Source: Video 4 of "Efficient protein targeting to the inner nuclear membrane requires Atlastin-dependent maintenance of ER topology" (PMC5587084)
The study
The authors ask what proteins need in order to travel from the endoplasmic reticulum (ER) to the inner nuclear membrane in human cells, and examine the part played by GTP and by Atlastins, membrane-bound GTPases of the ER known to fuse ER membranes with one another.

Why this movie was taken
It belongs to a set of live recordings of the ER under different Atlastin conditions. U2OS cells co-express GFP-KDEL, a soluble GFP in the ER lumen (the grey signal here), and cytATL2-RFP, a cytoplasmic fragment of human Atlastin 2 that can pair with endogenous Atlastins but lacks the transmembrane segments; it is overexpressed to interfere with Atlastin function. Companion movies show cells with RFP alone or with a mutant fragment (R244Q) that cannot dimerize. Single panel, about 10 × 10 µm, spinning disk microscope, one image per second for 1 min, played at 4 images per second; a clock in seconds is printed at top left (0 to 60). Many file frames are repeats.

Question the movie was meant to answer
How do ER tubules and their connections behave over one minute in a cell overexpressing cytATL2-RFP?

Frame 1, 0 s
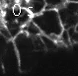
The peripheral ER of a U2OS cell is a single membrane-bound network, seen here through GFP-KDEL filling its lumen. Tubules are normally pulled out along microtubules or by motors, held in curved form by reticulon-type proteins, and joined where a tip meets another tubule. Atlastins on facing membranes pair and use GTP hydrolysis to fuse them, producing three-way junctions that keep the lumen continuous. The cytATL2 fragment can pair with endogenous Atlastin but has no membrane anchor, so it should occupy fusion partners unproductively; in other U2OS cells the matching ATL1 fragment left long, unbranched tubules [PMC5021524]. The test is whether, over a minute, tubules still make and keep connections.

At the start the network is partly connected but sparse. Several tubules still meet at junctions and enclose a large polygon, so fusion has not been abolished, or these are older junctions that survive. Other tubules appear unbranched or end freely: a long one runs into the outer region, which otherwise holds only very thin, faint strands, and a short hooked one ends in a curved tip beside a bright spot close to another tubule's end. Lumen is also unevenly distributed, with swollen, bright segments beside thin ones. One frame cannot show whether these ends are truly disconnected or leave the focal plane, nor whether cytATL2 is the cause.

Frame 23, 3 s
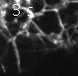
The network mostly holds its architecture while one small region between the main junction and the hooked tubule rearranges. There, the swollen luminal segment shifts toward the main junction and turns, mostly after 1 s. Meanwhile the bright spot at the hook's base dims and spreads, and by 3 s the hook's bend is angular, with thin strands around a small gap. A faint strand also runs from the bend toward the main junction, so this tubule is probably less isolated than I first suggested. Motor pulling, membrane tension or flow of luminal content could produce such a shift within seconds; alignment of strands does not prove that they fused.

The large polygon keeps its corners, and the long peripheral tubule neither grows nor retracts appreciably. Junctions that last three seconds say little about Atlastin, because strong inhibition breaks up existing networks as well as blocking new ones [PMC5021524], but not necessarily within seconds. A small GFP-KDEL spot appears inside the polygon near the main junction from 1 s, perhaps a detached ER vesicle or a tubule end passing through focus. The far part of the diagonal tubule dims, through redistribution of lumen or a small focus change.

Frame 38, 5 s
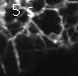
The network remodels an existing region into a clearer connection: the swollen luminal segment thins out, mostly by 4 s, and a nearly straight tubule now runs from the main junction to the branch point where the long peripheral tubule begins. The former hook remains as a short side branch. Because faint strands already bridged this region at 3 s, tension straightening a pre-existing tubule, with luminal GFP-KDEL spreading out of the swelling, is probably enough to explain it. A new fusion despite cytATL2 is possible, but overlapping tubules would look the same without photobleaching to test luminal continuity.

Elsewhere the large polygon stays closed while its edges move. One upper corner moves toward the neighbouring junction, shortening the link between them, and the polygon's far side goes from straight at 4 s to wavy at 5 s, suggesting slack or uneven pulling. Junctions therefore remain mobile without visibly breaking, and the long peripheral tubule hardly changes length.

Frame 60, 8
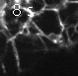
The network appears to turn the short side branch into a small closed loop. At 5 s its outer end was distinct from the nearby tubule; from 6 s a faint strand bridges them and strengthens, and by 8 s the enclosed gap is rounder. The branch tip may have fused sideways despite cytATL2, using residual Atlastin activity, but a pre-existing strand coming into focus or tubules merely touching would look the same. In other cells, such small rings often shrink and disappear as tension pulls their junctions together; this one is still open.

The polygon's far side stays wavy until 7 s and is nearly straight at 8 s, so its slack lasted about three seconds, and GFP-KDEL becomes concentrated near its lower corner, probably as lumen redistributes. That corner also loses its short link to the neighbouring tubule at 8 s, a link present since the start. The diagonal tubule's attachment to the main junction fades to a faint gap by 8 s, suggesting a thinned neck or possible detachment, although a focus change could also explain it. The long peripheral tubule remains stable.

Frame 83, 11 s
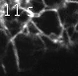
The network keeps its connections and restores one that had faded. The diagonal tubule, whose attachment to the main junction had faded, is joined to it again by 10 s and continuous at 11 s. The earlier gap was therefore more likely a thinned neck or focus change than a lasting detachment, although quick re-fusion cannot be excluded. At the polygon's far side, the corner lay just short of a neighbouring tubule at 8 s; from 9 s a strand bridges them again. The two were already linked in the first seconds, so this is probably an old junction that briefly thinned, not a new one made by residual Atlastin.

The small loop becomes more triangular but does not close, so its junctions are not being pulled together quickly. The link between the main junction and the polygon's upper corner kinks at 9 s and looks double by 11 s, probably two closely apposed tubules. The branch point of the long peripheral tubule sharpens as its short stub fades, while that tubule's length holds.

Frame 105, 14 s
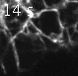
The network mainly settles, keeping the connections it had, while lumen moves within them. The swelling at the top of the small loop stretches toward the main junction from 12 s, and by 14 s that tubule is sharper and more evenly filled. A second bright segment appears near the long tubule's branch point at 12 to 13 s and then fades. GFP-KDEL probably shifts along these tubules as their calibre changes, which would suggest a continuous lumen here, although focus may contribute.

The diagonal tubule now meets this one in a distinct V just below the main junction, further weakening the case for detachment. The small loop stays open, so its junctions still resist being pulled together. The kinked link to the polygon smooths at 12 to 13 s, then shows a narrow gap again at 14 s, consistent with two apposed tubules. Beyond the polygon's far corner, a thin strand from a curved tubule, which ended short of its neighbour at 8 s, reaches it by 12 s as a Y. Residual Atlastin may have fused it, but contact or a return to focus would look alike. The long peripheral tubule neither grows nor retracts.

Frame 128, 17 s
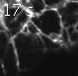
The network slides and reshapes its junctions while staying connected. The V where the diagonal tubule meets the one leading to the small loop becomes a Y by 17 s, its fork drawn slightly away from the main junction on a short stem. The two arms may be zipping together under tension, which would need no new Atlastin fusion.

The doubled link from the main junction to the polygon closes its gap by 16 s and becomes a compact patch, from which a short stub points into the polygon by 17 s. Two apposed tubules or a tiny ring could have collapsed, although the ends cannot be traced. The polygon's far side bows outward only at 17 s, again suggesting brief slack.

Beyond the far corner, the link to the neighbouring tubule is clear at 16 to 17 s, as it was in the first seconds, which fits an old junction that thins at times. The thin strand from the curved tubule further out fades again just short of that neighbour at 17 s. The small loop stays open and the long peripheral tubule keeps its length.

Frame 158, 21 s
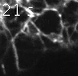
The network gains a second, thin strand between the main junction and the polygon's upper corner. Barely visible at 20 s, it spans the gap of about a micrometre at 21 s and encloses a narrow slit above the existing link. Appearing along its whole length at once suits a tubule swept sideways or rising into focus better than a tip growing across. Residual Atlastin could have fused its ends, but neither junction can be proved.

Beyond the polygon's far corner, the thin strand that stopped short of the neighbouring tubule at 17 s reaches it again by 18 s and stays, restoring the Y seen earlier. A small GFP-KDEL spot moves across the polygon's interior at about 0.4 µm per second from 18 to 20 s with no tubule visible behind it. It could be a detached ER vesicle, which strong Atlastin inhibition produces in other U2OS cells [PMC5021524], or a tubule end seen through focus.

The long tubule's branch point tightens into a compact three-way junction by 20 to 21 s, while the arm toward the small loop bows, so the pull there has probably shifted. GFP-KDEL gathers into a bright spot on the polygon's far side. The stub on the link's patch lengthens toward the diagonal tubule.

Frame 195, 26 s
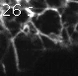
The network throws out a new tubule and loses it within seconds. A thin process grows from beneath the small loop into the outer region from 22 s, its tip advancing about 0.7 µm per second until 24 s, and is gone at 25 s. That speed suits motor-driven extension, since outgrowth does not need Atlastin. It made no visible lasting contact, so it either retracted or left focus.

Other contacts are tested nearby. The strand splaying from the link's patch extends to the diagonal tubule just below the main junction by 22 to 23 s, then from 24 s only a short stub remains, as expected if cytATL2 occupies Atlastin, although unblocked cells also make failed contacts. Faint strands also cross from the small loop's side to the diagonal tubule at 22 s and again at 26 s. By contrast, the second strand above the link persists.

Further down the diagonal tubule, the bright base of a side branch draws together with it into one compact node by 26 s, perhaps an existing junction tightening. The small loop rounds up and its apex brightens from 24 s, while the arm from the main junction seems to pass beside it, so their continuity is uncertain. The polygon and long peripheral tubule persist.

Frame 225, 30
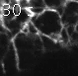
The network again makes contacts that do not last. A strand from the side of the small loop to the diagonal tubule strengthens until it divides the space between them at 28 to 29 s, then is gone at 30 s. The thin strand from the link's compact patch likewise reaches the diagonal tubule's stem by 28 s and shortens to a stub by 30 s, repeating its earlier touch and withdrawal. Tubules probably met their neighbours without fusing, as expected if cytATL2 occupies Atlastin, though motion through focus could look alike and unblocked cells also make failed contacts.

The small loop's apex sharpens toward the arm from the main junction by 28 s, and by 30 s its brightest lumen lies along the line of that arm, leaving a smaller triangular opening. Tension is probably drawing the loop against the arm, so they look continuous again, without proof of fusion.

The node on the diagonal tubule loosens, with a dim neck beyond it at 30 s, so its tightening by 26 s was not lasting. The arm from the denser ER fades just before the long tubule's branch point, probably by thinning. The second strand above the link, the polygon and the long peripheral tubule persist.

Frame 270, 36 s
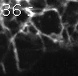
The network withdraws one tentative branch while making another contact nearby. The stub that twice touched the diagonal tubule is drawn into the link by 31 to 32 s and does not re-extend. Its contacts therefore probably never matured into a junction, consistent with cytATL2 occupying Atlastin, although failed contacts also occur in unblocked cells. Meanwhile the link and the polygon's upper edge pull apart into a narrow fork at 31 to 33 s and close together again by 34 s. A junction sliding along its tubules and zipping back would do this without new fusion.

The small loop's opening widens by 31 s, and by 34 s its apex separates visibly from the arm descending from the main junction, so their alignment at 30 s was not a lasting merger. At 35 to 36 s a short strand joins the apex to the diagonal tubule, outlining a tiny second gap beneath the fork. Residual Atlastin could have fused them, but contact or overlap over so short a time would look the same.

Near the polygon's lower corner, tubules outline a clearer small ring. The second strand above the link and the long peripheral tubule persist.

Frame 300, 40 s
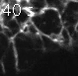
The network sends a new thin tubule toward the small loop and brings it to the bright node at the loop's base. A short stub from a faint branch point in the denser ER is little changed until 38 s, lengthens by 39 s and appears to reach the node at 40 s. Covering roughly a micrometre in a couple of seconds would suit motor-driven extension, though a faint existing tubule coming into focus is possible. Tubule outgrowth itself would not need Atlastin; whether this contact fuses despite cytATL2 depends on whether it lasts.

The strand joining the loop's apex to the diagonal tubule still outlines the tiny gap, so that contact has held for about four seconds, making a real junction somewhat more plausible. The link to the polygon splits into two strands at 39 s, then thins at 40 s as lumen collects at the polygon's upper corner, so its single course was not lasting. The polygon and long peripheral tubule persist.

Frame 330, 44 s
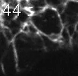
The network loses one new contact and restores another. The thin tubule that reached the base of the small loop is gone by 41 s, leaving only its stub in the denser ER. It probably withdrew without fusing, as expected if cytATL2 occupies Atlastin, though it may have left focus and unblocked cells also make failed contacts.

Beyond the polygon's far corner, the Y thins near its branch point at 40 s, its neighbouring tubule bends sharply outward at 41 s, and from 42 s the Y is whole and brighter. The same strand has joined these tubules since well before 30 s, so this is probably an older junction carried along by a moving tubule, not a new fusion.

The strand from the loop's apex to the diagonal tubule weakens by 43 to 44 s, making a stable junction there less likely, while the loop stays open. At the long tubule's branch point, the arm from the loop now curves smoothly into it, and a hooked tubule from the denser ER lengthens toward it. The polygon's upper edge becomes peaked where another tubule joins, suggesting a shift in tension on a surviving junction.

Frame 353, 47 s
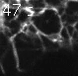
The network keeps the tubules joining its main junctions but loses its visible link to the denser ER at the long peripheral tubule's branch point. The hooked tubule heading there fades and shortens from 45 s, and the older arm disappears too. By 47 s the arm from the small loop turns sharply into the long tubule, leaving a two-way elbow. The hooked tubule's approach thus failed, consistent with cytATL2 occupying Atlastin; the older arm may have detached, or merely thinned or left focus, as it has faded before.

The small loop's apex regains a strand to the fork of the diagonal tubule by 47 s, so that contact is intermittent rather than clearly fused. Beyond the polygon, the Y persists, favouring a real junction, and its curved tubule abruptly gains a branched node at 47 s, too recent to call fusion. The polygon's peaked upper edge flattens from 45 s, so the pull there was brief. The long tubule's tip extends slightly sideways.

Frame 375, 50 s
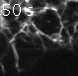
The network restores its visible link to the denser ER at the long peripheral tubule's branch point. The hooked tubule lengthens toward it again at 48 s, and by 49 s the thin older arm reaches the elbow, which at 50 s is sharper and has moved slightly outward. The older arm therefore probably thinned or left focus at 47 s rather than detaching for good, though re-contact or re-fusion within two seconds is possible. The hooked tubule still ends short of a clear junction.

Beyond the polygon, the branched node that appeared at 47 s is lost by 50 s, leaving a smoothly curved tubule. That contact probably let go without fusing, as expected if cytATL2 occupies Atlastin, while the older Y persists.

The small loop is drawn into a narrow triangle, suggesting tension, but stays open. The long peripheral tubule bends from 49 s and nearly pinches before its hooked tip, as its local calibre probably changes; its reach barely alters.

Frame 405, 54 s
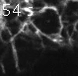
The network rebuilds its connections to the denser ER at the long peripheral tubule's branch point. The elbow relaxes into a smooth curve at 51 to 52 s, then tightens into a compact node at 53 to 54 s, slightly nearer the small loop. The formerly hooked tubule straightens and reaches close to this node from 52 s, but still seems to end at a faint gap, so contact is likelier than proven fusion. The older arm slackens from a straight strand into a curve that still approaches the node at 54 s, supporting thinning or focus loss, rather than lasting detachment, at 47 s. A shift in pull among surviving tubules could explain this without new Atlastin fusion.

The small loop's side facing the diagonal tubule blurs into a faint patch, so whether the loop is still closed is uncertain. The polygon's far side becomes more upright at 54 s and thins near its upper corner without clearly breaking. The Y beyond it persists. The long tubule keeps most of its length, while its hooked tip fades.

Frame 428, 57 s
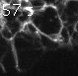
The network strengthens old connections and lets a tentative one go. At the long peripheral tubule's branch point, the older arm from the denser ER brightens into an unbroken curve by 56 to 57 s, giving a compact three-way junction with the arm from the small loop. This further supports thinning or focus loss, not lasting detachment, at 47 s. The formerly hooked tubule never closes its gap: its tip draws back from 56 s and is shorter and fainter at 57 s. It probably failed to fuse, as expected if cytATL2 occupies Atlastin, though failed contacts also occur in unblocked cells.

The stub in the denser ER that touched the loop at 40 s and withdrew extends again, and from 55 to 57 s its strand meets the shoulder of the loop. Fusion despite cytATL2 is possible, but two seconds of contact cannot show it.

The arm from the loop goes from straight to bowed at 56 s, probably because tension on it fell. Meanwhile the loop's apex and the diagonal tubule come to form one continuous arch below the main junction, so lumen probably refills a thinned connection there; new fusion is not needed. The polygon and the Y beyond it persist, and the long tubule keeps its length.

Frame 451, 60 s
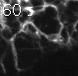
The network ends the minute with its main junctions intact and its tubules still being pulled about. The arm from the small loop goes from bowed to nearly straight by 58 to 60 s and a sharper junction forms at the loop's base, so tension on that arm has probably returned. The strand from the denser ER still meets the loop's shoulder at 60 s, outlasting its contact at 40 s, so a junction there is becoming plausible. The formerly hooked tubule curves toward the long tubule's branch point again at 59 s but fades, still short of it, by 60 s.

The long tubule's hooked foot brightens and reaches about 0.4 µm further sideways at 59 s, then partly fades at 60 s. A very thin strand already continued from this foot along the cell edge, so lumen may have briefly filled it; the tip need not have grown. The thin strand crossing the outer region to the tip of the diagonal tubule's side branch is brighter from 58 s.

Over the minute, older junctions mostly survived while many new contacts let go. Cells with RFP alone or the R244Q fragment remake most of their polygons in that time, so this near-standstill fits impaired Atlastin fusion under cytATL2.

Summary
The peripheral ER is one membrane network in which motors and tension move tubules, while Atlastin normally fuses tubules that touch. GFP-KDEL reports the lumen. In this cell, cytATL2 should compete with Atlastin pairing. The older architecture survived the minute: the large polygon stayed closed while its opening grew by roughly a fifth, and the long peripheral tubule kept its length, although corners and branch points slid and bent.

Several contacts did not last. A strand reached the diagonal tubule at 22–23 s and 28 s but withdrew each time. A tubule grew beneath the small loop at 22–24 s and was gone at 25 s. A strand between loop and diagonal tubule was lost between 29 and 30 s, and another reached the loop at 40 s and was gone by 41 s, returning from about 55 s. A few connections lasted: the small loop closed by 8 s, a Y beyond the polygon was seen by 12 s and, with brief fading, to 60 s, and a second strand above the polygon's link appeared at 21 s and stayed. Lumen redistributed throughout, notably at 3–5 s.

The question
Tubules kept moving, extending and touching, but the network was hardly rebuilt: older connections persisted, many new contacts lasted only seconds and few endured. The companion movies show how unusual this is. Ten seconds apart, the ER pattern here correlates at 0.91, against 0.46 in the RFP cell and 0.44 in the R244Q cell, where most polygons are remade within the minute; the cell injected with GTPγS, which should block GTP hydrolysis, gives 0.90. This cell also has roughly a third as many junctions per area. Loss of remodelling therefore follows a fragment able to dimerize, which fits impaired but incomplete Atlastin fusion. One cell per condition, uncertain focus and no test of luminal continuity limit the conclusion, and the controls' finer mesh exaggerates the difference. The clock's "s" also overlies the main junction, weakening readings there.

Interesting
1. Small GFP-KDEL spots move inside the large polygon, near the main junction from 1 s and then repeatedly; one travelled about 0.4 µm per second at 18–20 s and one stayed near the centre from about 44 to 60 s. They may be detached ER vesicles, since strong Atlastin inhibition fragments the ER in other U2OS cells [PMC5021524], or tubule ends seen through focus. Movement is certain; detachment is a guess. Fast three-dimensional imaging with a membrane marker would test it.

2. Small loops resist closure. The ring near the polygon's lower corner, traceable through most of the minute, and the small loop, open from 8 s though narrowed from about 52 s, may be held by microtubules or junction-stabilising proteins such as lunapark. Persistence is fairly certain; the cause is a guess. Tracking ring lifetimes after microtubule depolymerisation or lunapark depletion would test it.

3. Apparently free ends have very thin continuations. Faint strands lead from the short outer-edge tubule to the long tubule's branch point, cross the outer region to the diagonal tubule's side branch, and run from the long tubule's foot along the cell edge; the first two are visible from 0 s. They could be narrow tubules carrying little lumen, though the cell edge itself may contribute to the last. Confidence in continuity is moderate. Luminal photobleaching and super-resolution imaging would decide.

